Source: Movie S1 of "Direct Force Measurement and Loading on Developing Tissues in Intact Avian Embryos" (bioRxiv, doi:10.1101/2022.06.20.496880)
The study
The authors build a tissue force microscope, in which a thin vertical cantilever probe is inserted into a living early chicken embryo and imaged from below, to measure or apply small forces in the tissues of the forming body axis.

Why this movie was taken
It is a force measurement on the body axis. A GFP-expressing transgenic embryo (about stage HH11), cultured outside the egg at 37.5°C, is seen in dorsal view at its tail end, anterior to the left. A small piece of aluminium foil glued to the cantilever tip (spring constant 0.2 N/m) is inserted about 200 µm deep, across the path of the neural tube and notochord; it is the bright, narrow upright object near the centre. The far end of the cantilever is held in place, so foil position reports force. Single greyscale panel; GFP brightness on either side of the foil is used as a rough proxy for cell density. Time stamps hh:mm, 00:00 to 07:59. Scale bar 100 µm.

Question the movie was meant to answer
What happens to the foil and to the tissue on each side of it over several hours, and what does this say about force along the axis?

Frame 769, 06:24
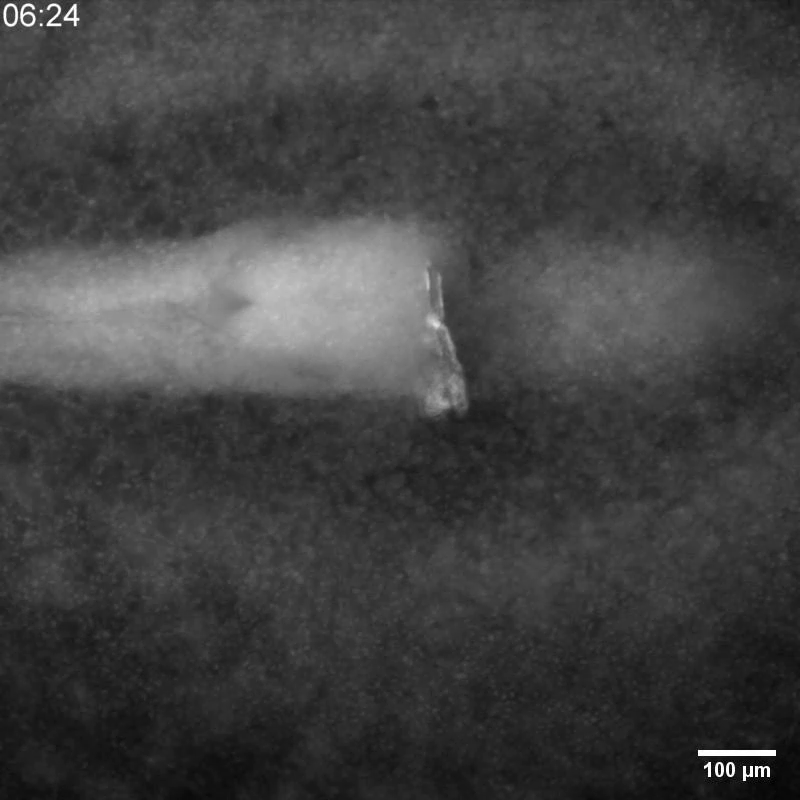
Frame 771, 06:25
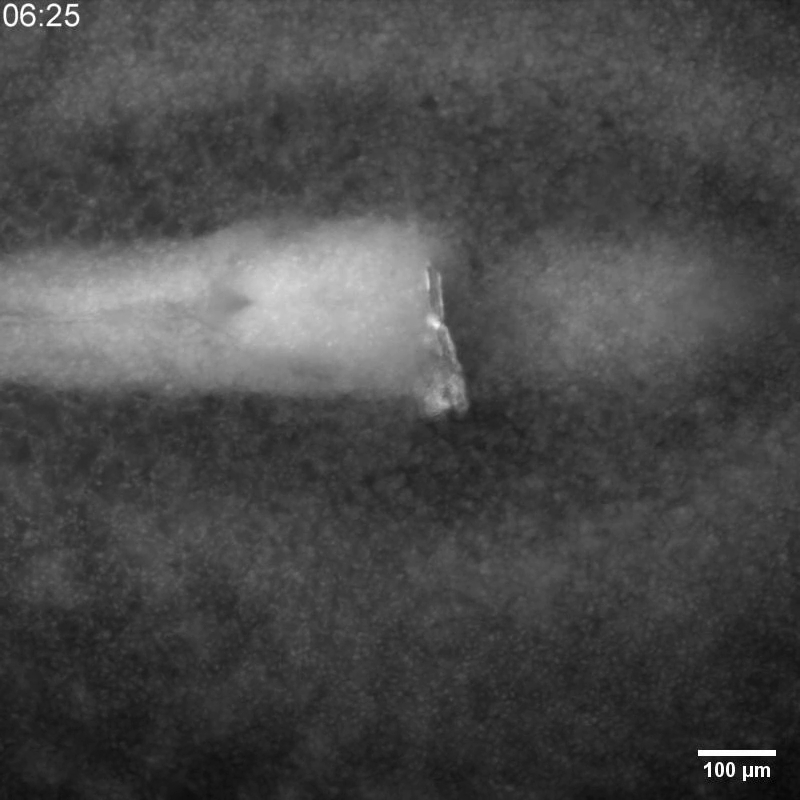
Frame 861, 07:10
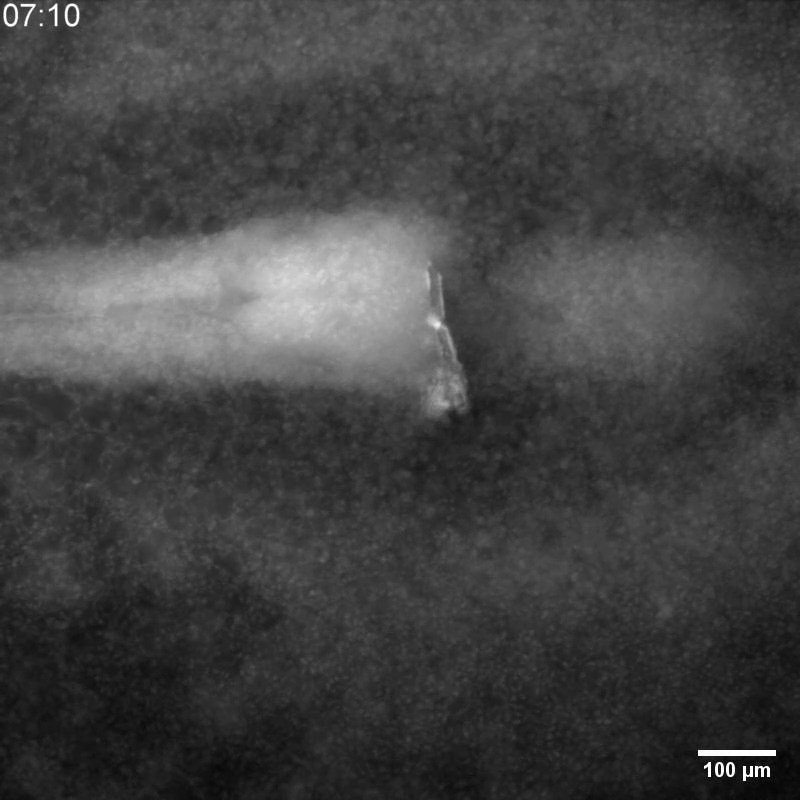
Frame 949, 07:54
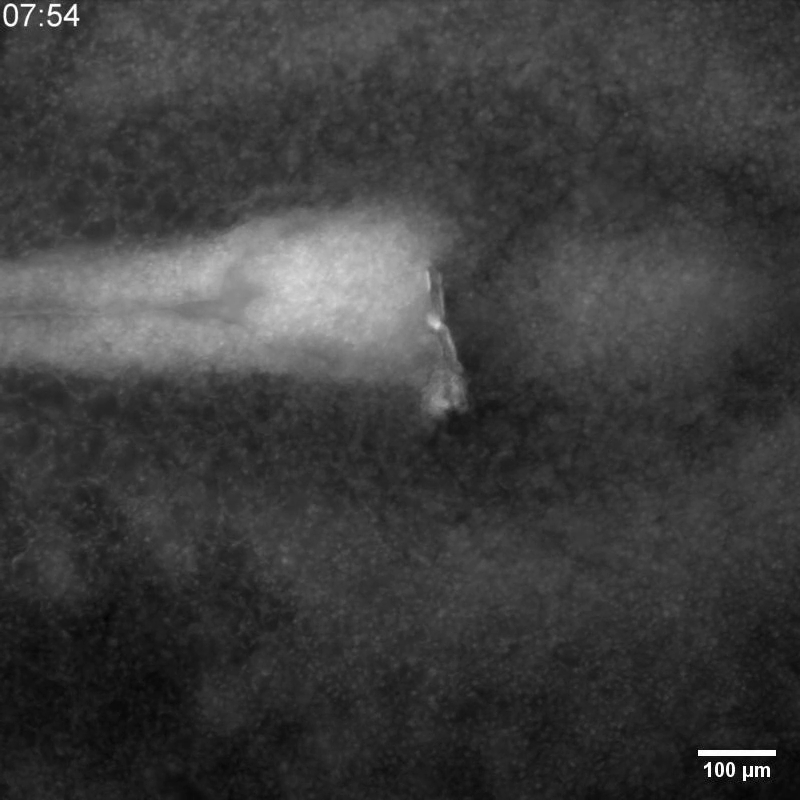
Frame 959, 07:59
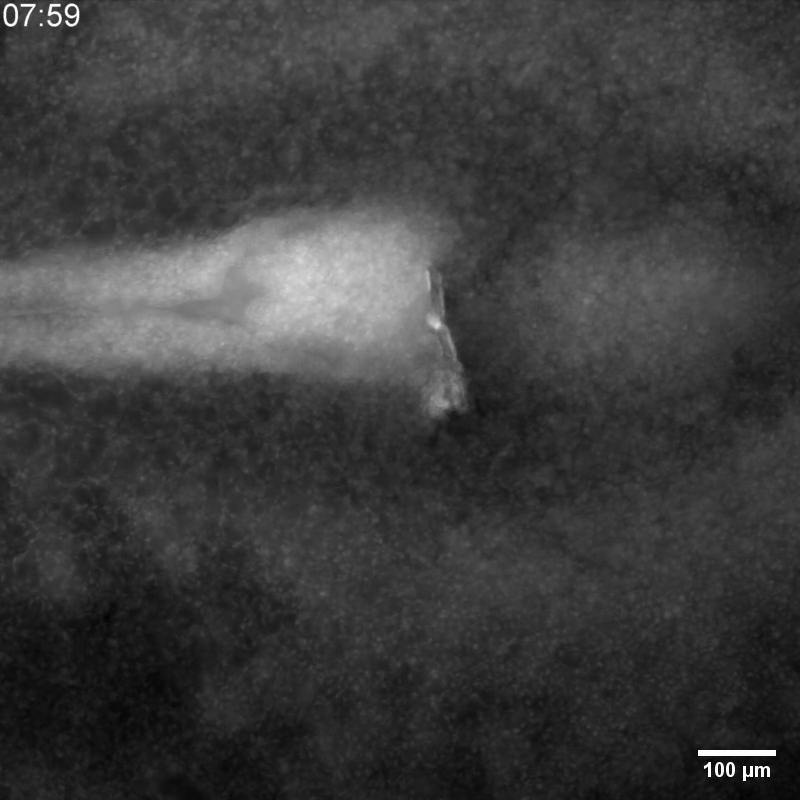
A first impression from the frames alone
The front of the compressed plate changes from notched to bulging headward. Seen: until about 07:10 the pit ends as a point directed tailward into the plate, and around 06:25-07:10 a faint midline crease continues from it between two brighter lobes. By 07:45-07:59 the point and crease are largely lost. The bright plate now ends in a rounded front that bulges into the depression, with a dark arm on at least one side. Inference: a median furrow seems to give way to a dome, as would occur if plate compressed lengthwise buckled upward or piled up. The notes attribute the forked depression to fold bending. Doming of the plate is an alternative that would also help explain how tissue keeps arriving without raising the force.

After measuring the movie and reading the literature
Neural groove reappears; plate front does not bulge
In the last 50 minutes of one embryo the tissue ahead of the foil does not bulge headward: its notch persists, all 20 patches tracked at its front move tailward, and its outline looks different because the nearly closed neural groove in front of it becomes visible again, through parting of the folds or a shift in focal depth.

In this movie of one embryo a foil blocks the elongating chick axis, and tissue gathers ahead of it. In front of that bright plate lies the last open part of the neural groove, a dark pit with a point directed tailward. The first reader saw the point give way, between 06:25 and 07:59, to a rounded front bulging headward, and suggested that the squeezed plate had domed.

Two tests that would settle the cause cannot be run: plate height, and whether the folds physically open, both need optical sections, and no other movie resolves this region.

The appearance does change, but not as described. The point persists and moves tailward. The notch is 14-18 px deep on its lower side until 07:00 and 12 px at 07:48, and the steepest-edge positions still show it at 07:59. Its edge softens to about half its earlier steepness, so it is harder to see in stills. All 20 of 20 patches tracked at the front moved 6-11 px tailward between 07:10 and 07:57. The lower flank recedes slightly faster than the tip, which blunts the notch a little; that small change is the only measured support for the reported rounding.

The clearer event lies ahead of the plate. The groove, almost invisible at 06:54, darkens again by 07:59 (contrast at x=150: 0.02 to 0.15). Loss and return also occur about 225-245 µm farther forward, where a dome at the plate front is an unlikely cause. Fold separation falls at 11 of 11 positions before 06:24 and grows at 11 of 11 after 07:10. Shorter windows are less clear: only the group nearest the fork reverses strongly, in the last window, and larger patches at x=130 hardly separate.

Two causes remain. The upper edges of the folds may really part, or axial tissue may have shifted in depth so that the focal plane cuts a deeper part of the groove or lumen. From about 06:24 fold texture sharpens and brightness falls, while the foil and upper lateral tissue change little, and mostly inner edges move. I judge the two about equally likely.

The source paper shows this embryo only to 06:00, still notched, and calls the folds closing and narrowing. The nearest paper I opened reports reversed fold convergence under membrane tension (PMC10241863). A 1993 paper on closure and reopening of the posterior seam in living chick embryos is known to me only by title.

The doming reading is not supported, and says nothing secure about how tissue arrives without raising force. Focal stacks at 07:00 and 08:00, with an unblocked embryo, would decide. Interest is low.

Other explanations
1. Doming or buckling of the compressed plate (first reader), about 10%. For: plate texture sharpens about 2-3 fold, so its surface may approach the focal plane; the lower notch shallows by 2-3 px; the plate is being shortened, since patches slow towards the foil. Against: 0 of 20 front patches move headward; the groove also vanishes and returns about 225-245 µm ahead of the plate; tissue behind the foil sharpens about twofold too. A small rise in height cannot be excluded. 
2. Focus or z-shift of axial tissue, about 50% as cause of the groove's return (may coexist with parting). For: fold texture is flat until about 06:24 (1.38), then rises to 1.83 while brightness falls from 125 to 100; upper lateral tissue is flat. Foil sharpness changes little after 06:24 (4.09 to 4.28), so the objective probably did not move relative to the foil. Against: lateral-lower tissue also rises slightly; no jump; wall motion is smooth. 
3. Lumen of a closed tube seen through its roof, a version of 2. For: a broad band (30 px) at x=70. Cannot be separated in one plane. 
4. Display scaling, bleaching or splicing: rejected as cause. Only frames 415 and 423 are flagged dim; the number of saturated pixels is steady.

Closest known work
Nearest opened: PMC10241863 (keyword passages): in chick culture, raised vitelline-membrane tension delays neural tube narrowing and in about 20% reverses convergence. Same: reversal of fold convergence; differs: membrane tension, not a foil; wider axis. Left as new, at most: an apparent reversal in one foil-blocked embryo, cause unknown. 
Not opened: van Straaten et al. 1993, 'Raphe of the posterior neural tube in the chick embryo: its closure and reopening as studied in living embryos' (Dev Dyn 198:65-76). No PMC copy found; known only by title from the references of PMC13680966. It may be the closest of all. 
PMC13680966 (keyword passages): chick folds close by button contacts whose gaps then close; posterior neuropore zips. Differs: no reopening in passages seen. 
PMC11466625 (keyword passages): foil compression of the posterior axis; no buckling or doming passage found. 
PMC10259510 (keyword passages): published version of the source.

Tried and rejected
Outer axis width from steepest edges jumped by 20 px or more between times, so it supports only 'no clear widening'. Steepest-gradient front per row jumped between edges off the midline, so half-level crossing was used. Midline crease was near noise except at the tip. Fold separation in 15-min windows was noisy and mixed in sign for two of three groups. A first front measurement failed on an indexing error and was redone. Movies S2-S4 were viewed as controls; none resolves the fork.

